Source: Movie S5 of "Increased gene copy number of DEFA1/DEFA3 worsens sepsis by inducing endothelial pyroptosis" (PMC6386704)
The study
Mice naturally lack neutrophil defensins. The authors made transgenic mice carrying the human genes DEFA1/DEFA3, which encode the neutrophil peptides HNP1–3, at low (6) or high (48) copy number. They compare these with wild-type mice after cecal ligation and puncture (CLP, a sepsis model) or a sham operation.

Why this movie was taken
It belongs to a set filming leukocytes in vessels of all three genotypes after CLP or sham. This one is a low-copy-number mouse, 72 h after sham operation, with no CLP. A single mesenteric vessel was imaged in the living, anaesthetised mouse by two-photon microscopy. Red is rhodamine 6G, injected intravenously to label leukocytes. Single panel, with a small overview inset at top right; 50 frames, about 3.3 s apart, for about 2 min 42 s (printed clock). Scale bar 100 µm. The authors count a cell as adherent if it stays still along the inner vessel wall for at least 1 min.

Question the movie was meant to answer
How do labelled leukocytes behave in the vessel of this control mouse, and do any stay attached to the wall?

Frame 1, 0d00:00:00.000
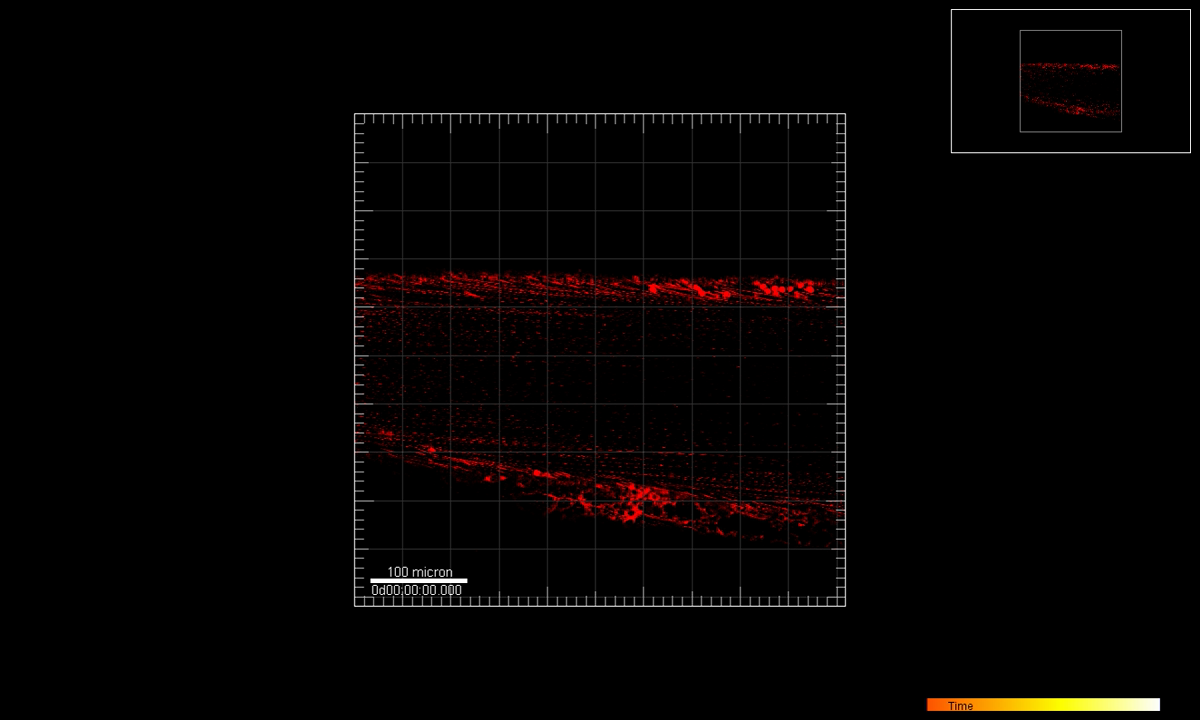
This is a mesenteric vessel about 170–240 µm across, probably a large venule or small vein, carrying blood between two endothelial walls. Rhodamine 6G collects in mitochondria, so it marks leukocytes, but also platelets and, more weakly, cells of the wall; red cells stay dark. In venules generally, leukocytes pushed to the margin roll on selectins, and activated endothelium or chemokines can then switch their integrins to firm binding on ICAM-1. This mouse's neutrophils should carry a modest dose of HNP1–3, and 72 h after sham surgery it has no septic stimulus, so the movie tests baseline leukocyte–wall contact.

At this moment blood is flowing: the lumen holds fine dashes lined up along the vessel, as expected of small labelled bodies, probably platelets and some leukocytes, moving too fast to be scanned as whole cells. Along one wall sit about a dozen compact, round cells of about 10 µm, leukocyte-sized, in two groups. Beyond the opposite wall, a mesh of ring-shaped outlines lies on the outer side of the flowing dashes, so most of it is probably wall or perivascular tissue rather than leukocytes inside the vessel; its dark centres, roughly 10–20 µm wide, could be unstained nuclei or fat droplets. The compact, round outlines suggest cells moving far more slowly than the dashes, but one frame cannot separate rolling from adhesion, which requires at least 1 min of stillness.

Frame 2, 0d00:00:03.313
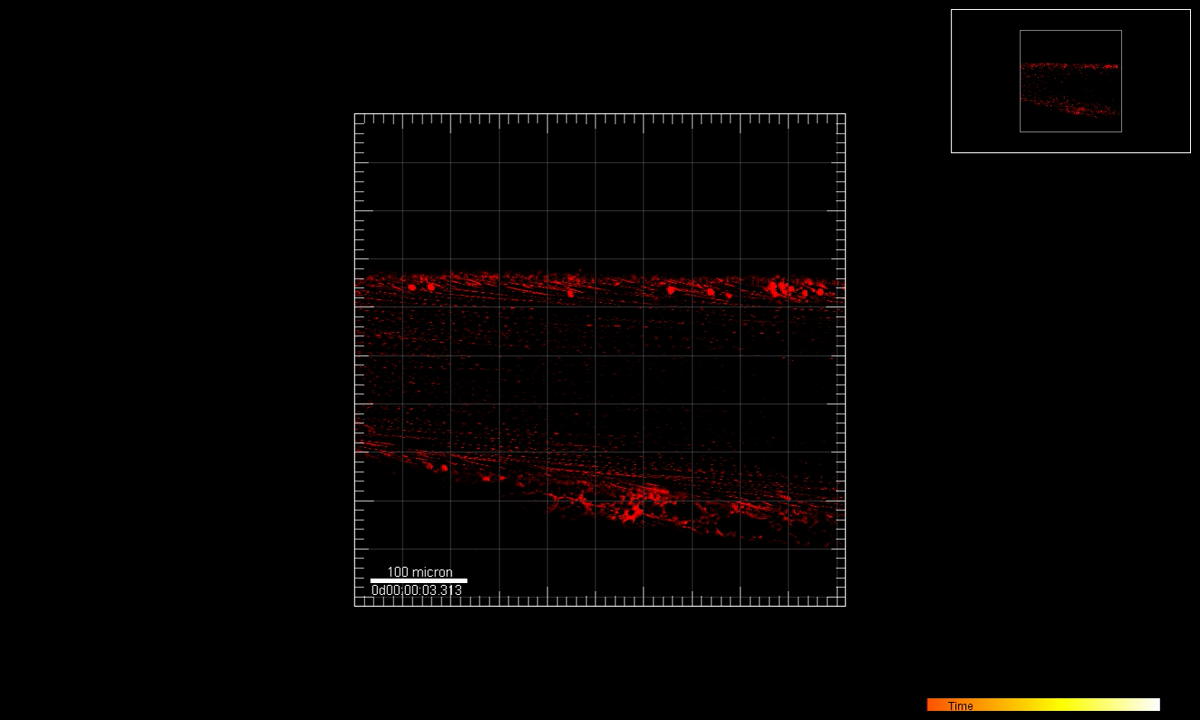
Leukocytes at the margin are mostly travelling along the endothelium rather than holding on, the behaviour expected of rolling on short-lived selectin bonds. Along the straighter wall, the middle group has broken up within 3.3 s into a few separate cells, the denser group has rearranged, and round cells now occupy stretches that had none. The walls have not shifted, so the cells themselves moved. Identities and direction cannot be traced securely across this gap; displacements of tens of micrometres would mean roughly 5–30 µm/s, a plausible rolling range. On the opposite wall, two bright cells have gone and two others have appeared upstream or downstream of them.

A pair of small cells on that wall has stayed put, as has the ring-shaped network, which keeps its branching outline. That favours resident wall or perivascular cells for the network, though attached leukocytes remain possible. Fine dashes still fill the lumen, so flow continues. Nothing yet meets the 1-min criterion.

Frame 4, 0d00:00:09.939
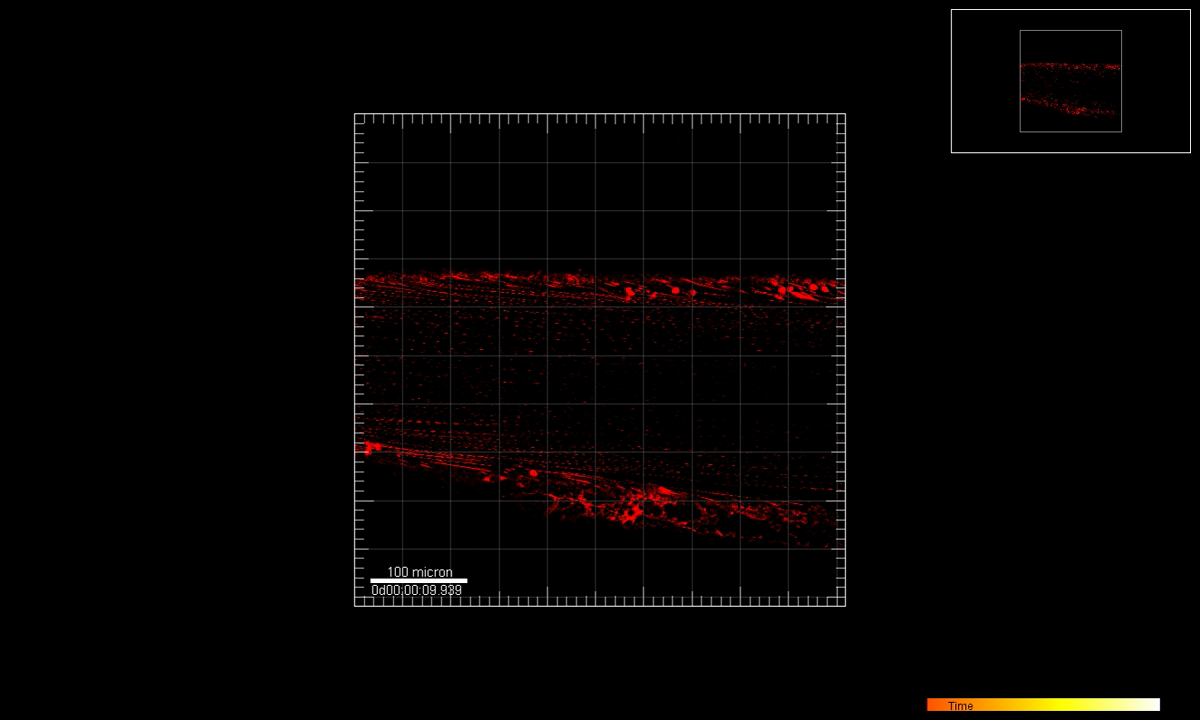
Marginal leukocytes keep passing along both endothelial walls without settling, which fits weak, rapidly broken contact rather than integrin-mediated arrest. On the straighter wall, the dense group had thinned to a few separate cells by 6.6 s, while more than 300 µm of wall beside it held no distinct round cells. By 9.9 s several occupied that stretch and another small group stood where the dense one had been, so the site is refilled by different or displaced cells.

These cells are being held back by the wall. Bodies carried freely in the same marginal layer smear into oblique streaks that imply roughly 1 mm/s or more, whereas most round cells are scanned almost undistorted, which needs speeds of tens of µm/s up to perhaps 150. In other mouse venules, leukocytes slower than a critical speed set by mean flow and the cell-to-vessel size ratio count as rolling (PMC3102115). With this flow that limit should be at least about 70 µm/s, so rolling is the better reading than free drift. One elongated body at the wide end at 9.9 s is smeared as if moving several times faster, so not every marginal cell is in contact.

On the opposite wall, round cells appeared at the luminal edge of the ring-shaped network and farther along, then left within 3.3 s. The network kept its outline, strengthening the case for wall or perivascular tissue, and the small pair has held for about 10 s, far short of 1 min.

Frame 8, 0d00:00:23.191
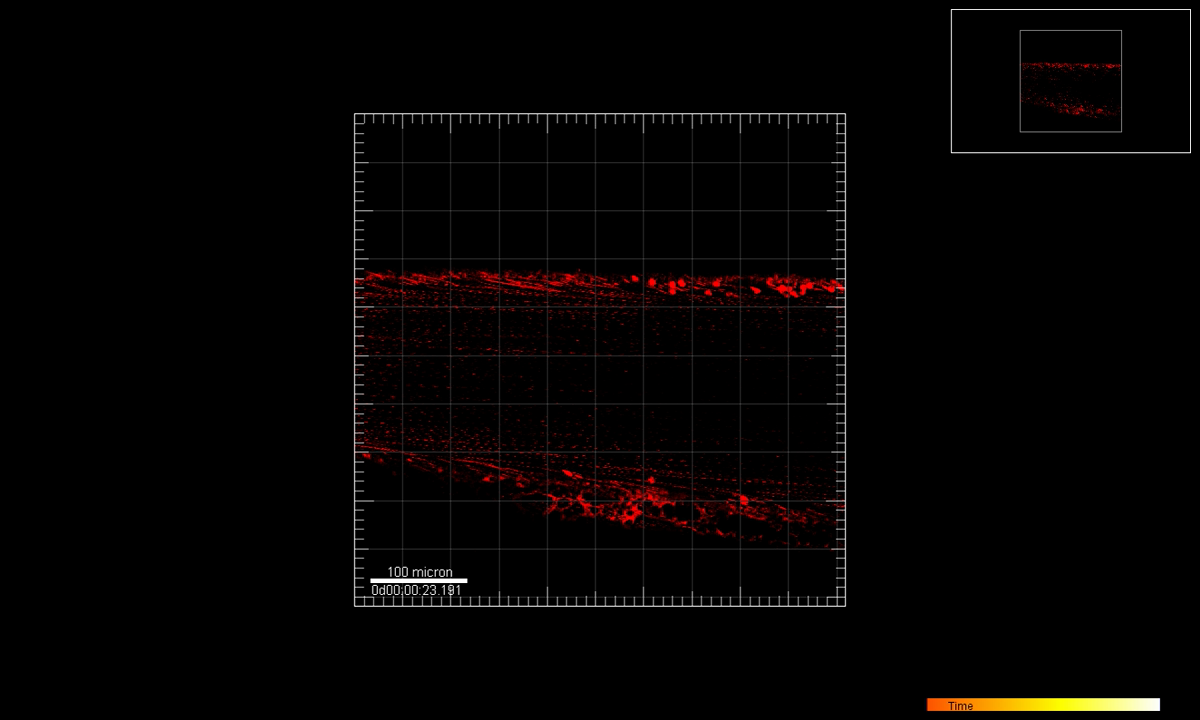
Leukocytes are still exchanging along the endothelium, with no sign yet of a switch to firm arrest. On the straighter wall, about fifteen round cells now occupy one half of the visible stretch, against about ten at 9.9 s. Numbers dipped at 13.3 s before rising, and the spacing changed every 3.3 s, so this is probably an uneven supply of passing cells, not accumulation. At the most crowded spot the large cells change arrangement each time, but a body of about 5 µm, half the width of the leukocytes, can be made out in place whenever the crowd thins. It could be an attached platelet, part of a leukocyte or a cell of the wall. Selectin-mediated rolling would explain the large cells; possible matches of 40–65 µm per frame (about 12–20 µm/s) remain insecure.

On the opposite wall, a cell beside the network at 13.3 s was absent for two frames, and a similar one is there now. Another site farther along was occupied at 16.6 s, empty at 19.9 s and occupied again, suggesting repeated brief visits. The network is unchanged, and the small pair has held for about 23 s, still short of 1 min.

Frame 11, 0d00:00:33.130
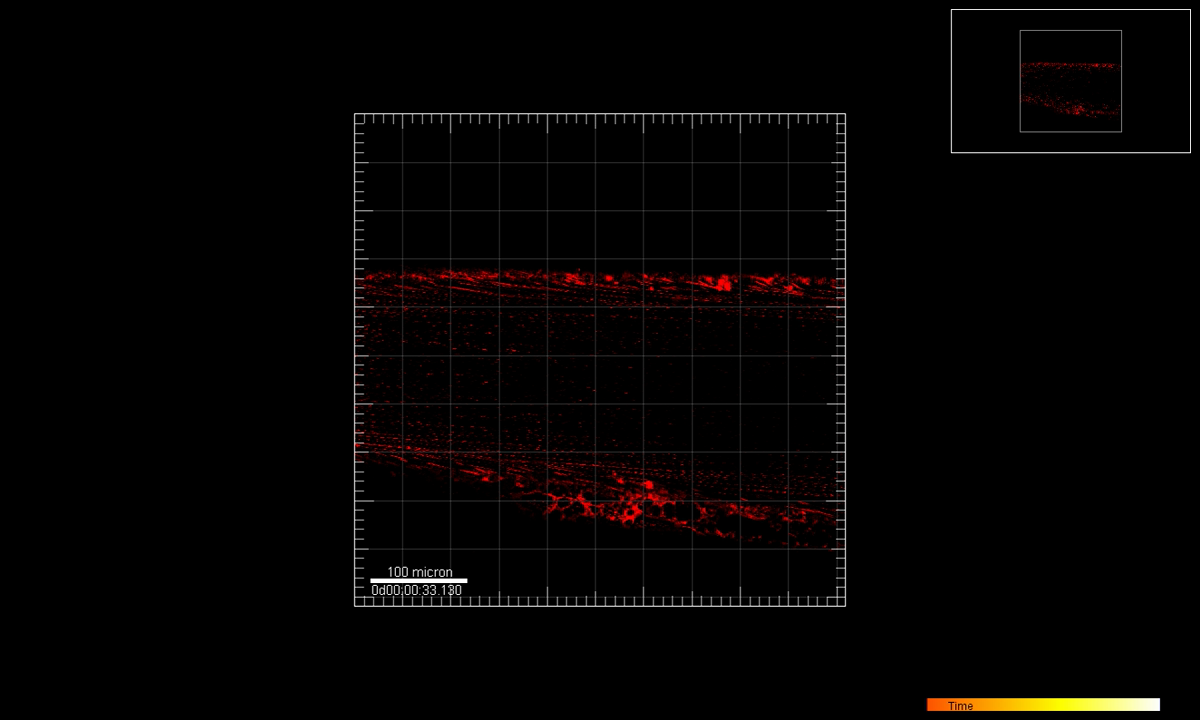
The burst of marginal leukocytes has passed, which supports uneven supply of moving cells over accumulation. On the straighter wall, about fifteen distinct cells fell to roughly six to eight by 26.5 s and fewer at 29.8 s. The endothelium cleared progressively toward the vessel's wider end, suggesting travel that way, as expected if this vessel drains toward a larger vein, though individual cells cannot be matched. A new tight group of about three cells has now appeared in a stretch empty 3.3 s ago. The earlier crowded spot now shows mainly streaks passing the small fixed body of about 5 µm, which stayed as the large cells left. Any selectin contacts of the large cells here are therefore brief, without visible integrin-mediated arrest.

On the opposite wall, the cells at the network's edge and farther along had left by 26.5 s; the network-edge site is now occupied again after two empty frames, indicating another visit. The network itself is unchanged. Of the small pair, the upstream body is as bright as at the start, while its downstream partner is fading in place. The upstream body therefore remains attached to, or part of, the wall for at least 33 s.

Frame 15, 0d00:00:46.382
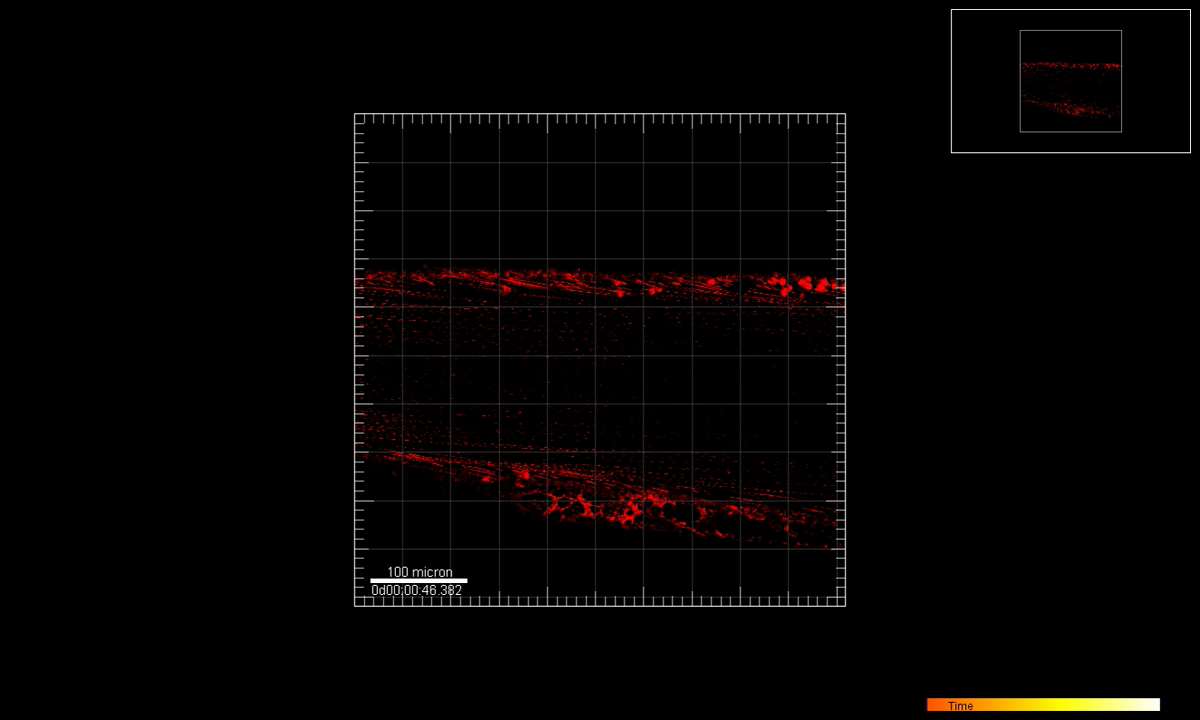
Leukocytes are passing in another wave along the straighter endothelium, and their changing positions now support travel toward the vessel's wider end. The tight group seen at 33 s left its site by 36 s, when several cells appeared farther toward that end; by 40 s cells were spread along much of the wall. The closest plausible downstream matches imply roughly 15–25 µm/s, compatible with selectin rolling, though cells could be swapped between frames. The wide-end stretch has held large cells since 36 s, but in a different arrangement each time, now about six to eight. This looks like through-traffic rather than arrest.

On the opposite wall, the network-edge site was occupied at both 33 and 36 s, the first visit there that may have outlasted one frame, then emptied by 40 s. Two cells upstream at 36 s were also gone by 40 s. The network keeps its form, again favouring resident tissue. The upstream member of the small pair is undimmed at 46 s, while its partner has nearly faded from view. It measures only about 6 by 3 µm and curves beside a dark centre on the outer side of the flowing streaks, so a cell of the wall is likelier than an attached leukocyte.

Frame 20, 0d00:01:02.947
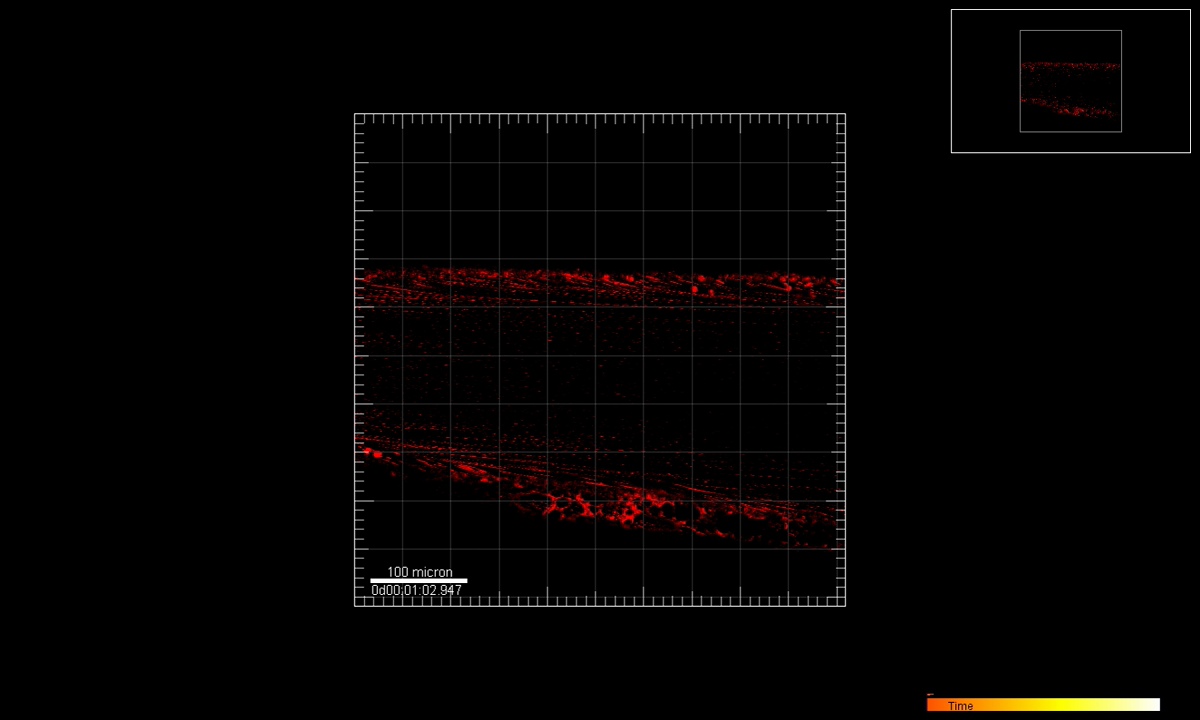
The leukocyte wave has drained from the wide-end endothelium without leaving arrested leukocyte-sized cells. The crowded group there thinned by 50 s and had given way mostly to streaks by 56 s; a few cells returned by 60 s and had already been rearranged by 63 s. This repeated emptying and refilling favours intermittent supply with weak, reversible contact, most simply rolling.

On the opposite wall, a bright cell beside the network appeared only at 60 s, and two new cells now sit at the narrow end, compatible with supply from upstream. Round cells just upstream of the network at 46 and 50 s occupied different places and were gone by 53–56 s, so they were separate passages rather than one pause.

The movie has now passed 1 min, and no round, leukocyte-sized cell can be followed in place throughout. Two smaller bodies can. One is the upstream member of the small pair, still bright, about 6 by 3 µm and probably part of a wall cell. The other is the body of about 5 µm at the wide end of the straighter wall, which lies within the marginal stream and reappears each time the large cells clear. Both are still long enough to satisfy the time criterion, but their size and unlabelled identity mean that neither is a demonstrated adherent leukocyte. The network has also kept its position, as resident tissue would.

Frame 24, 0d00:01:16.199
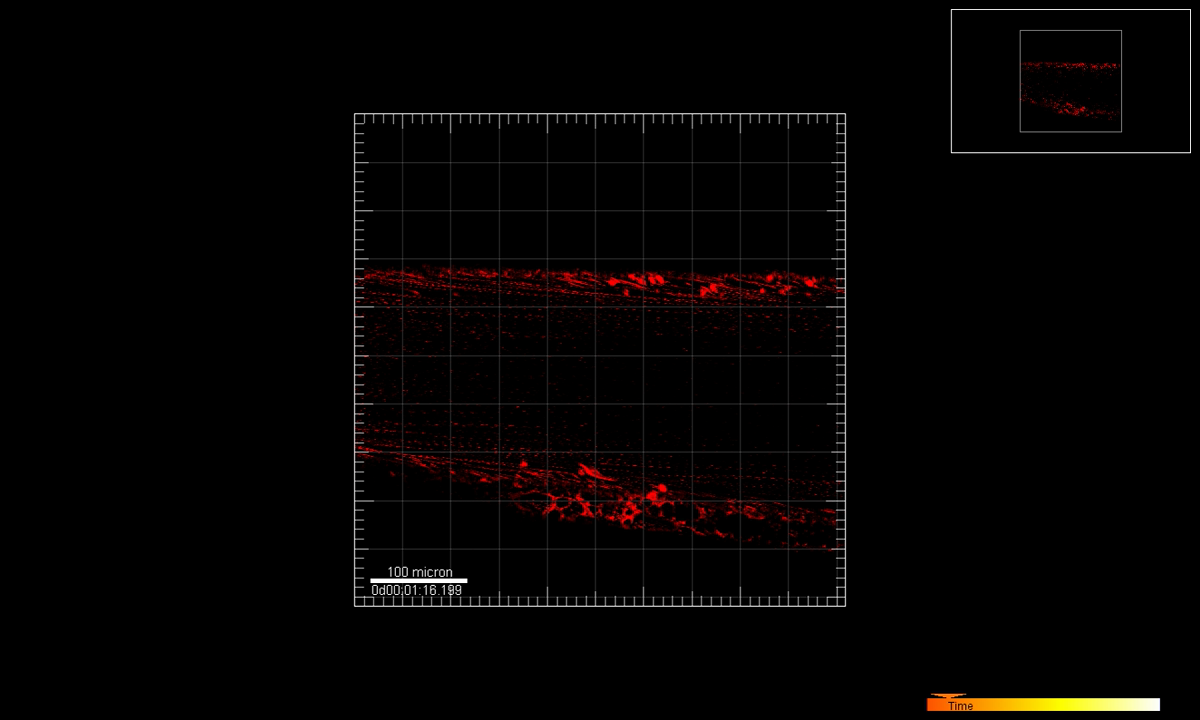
Leukocytes are sending another wave along both walls, and contact with the endothelium still looks transient. On the straighter wall, about six or seven cells held the wide-end stretch at 66 s, only a tight group remained nearer its downstream limit at 70 s, and by 73 s that group had gone, leaving the small fixed body. A new, denser set then filled the middle by 76 s. Two sites there were occupied at both 73 and 76 s, which could mean brief slowing or replacement by similar cells.

On the opposite wall, a round cell upstream at 70 s and another about 75 µm nearer the network at 73 s could be one cell rolling toward the wide end at roughly 20 µm/s, but this is a single insecure match. The large elongated body now beside the network is smeared along the flow as if moving at about 250 µm/s, so it is probably a cell or small cluster carried past with little contact rather than the continuation of that track. Two round cells now sit at the network's luminal edge, a site without distinct round cells at 73 s, so they are recent visitors. The network keeps its position, though its upstream rings are becoming clearer, probably through slow focal drift. No round cell can be followed in place for 1 min.

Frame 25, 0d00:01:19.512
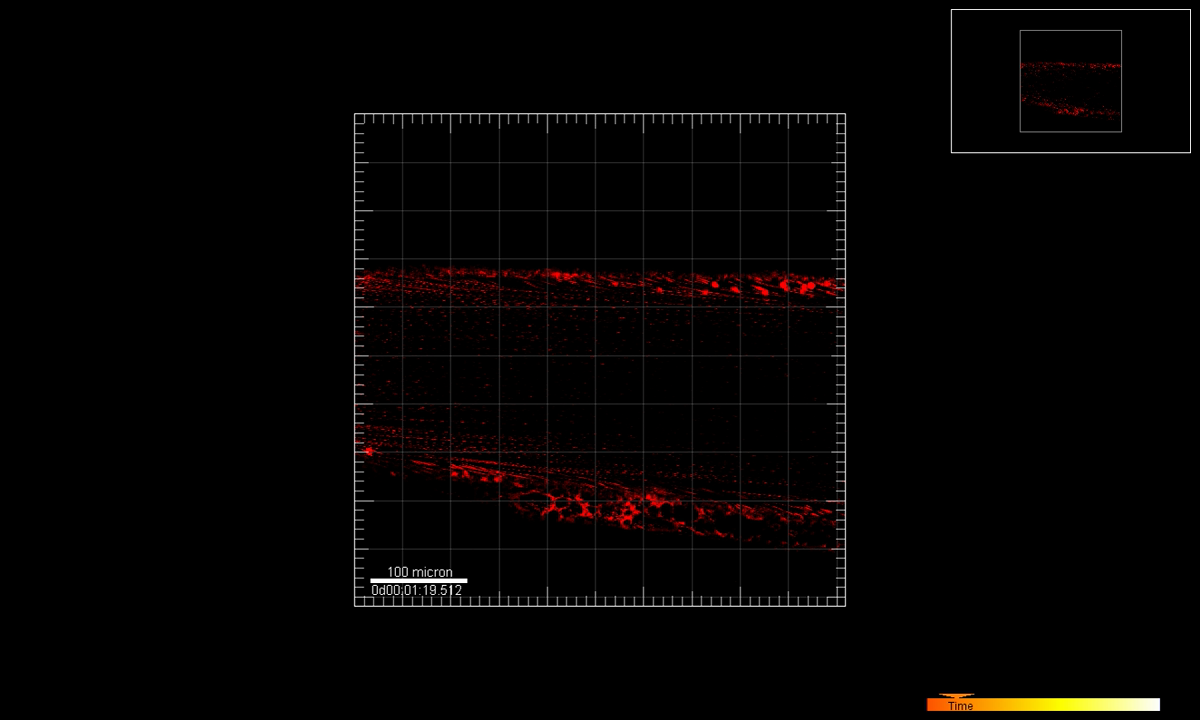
Leukocytes on the straighter wall are being carried along as a group, and this interval gives the clearest direction so far. The middle set and the smaller pair ahead of it at 76 s have plausible counterparts about 100 µm closer to the wide end at 79.5 s, with similar spacing. That implies roughly 30 µm/s, slightly faster than the earlier estimates. P-selectin rolling in mouse cremaster venules averages about 33 µm/s (PMC3102115), and the streaks beside these cells move at least thirty times faster, so fast selectin rolling fits better than free flow, although selectins are not labelled. The middle stretch now holds only small bodies, so the sites occupied at both 73 and 76 s did not keep their large cells, arguing against arrest there.

On the opposite wall, the outer of the two visitors at the network's edge has left; only a smaller signal remains at the inner cell's site, possibly network itself. About three new cells now line the endothelium upstream beside the small fixed body, with another at the narrow end, as expected of fresh supply. The upstream cell and the smeared body at 76 s have no clear downstream match, so they may have moved out of view or left the focal plane. The network is unchanged.

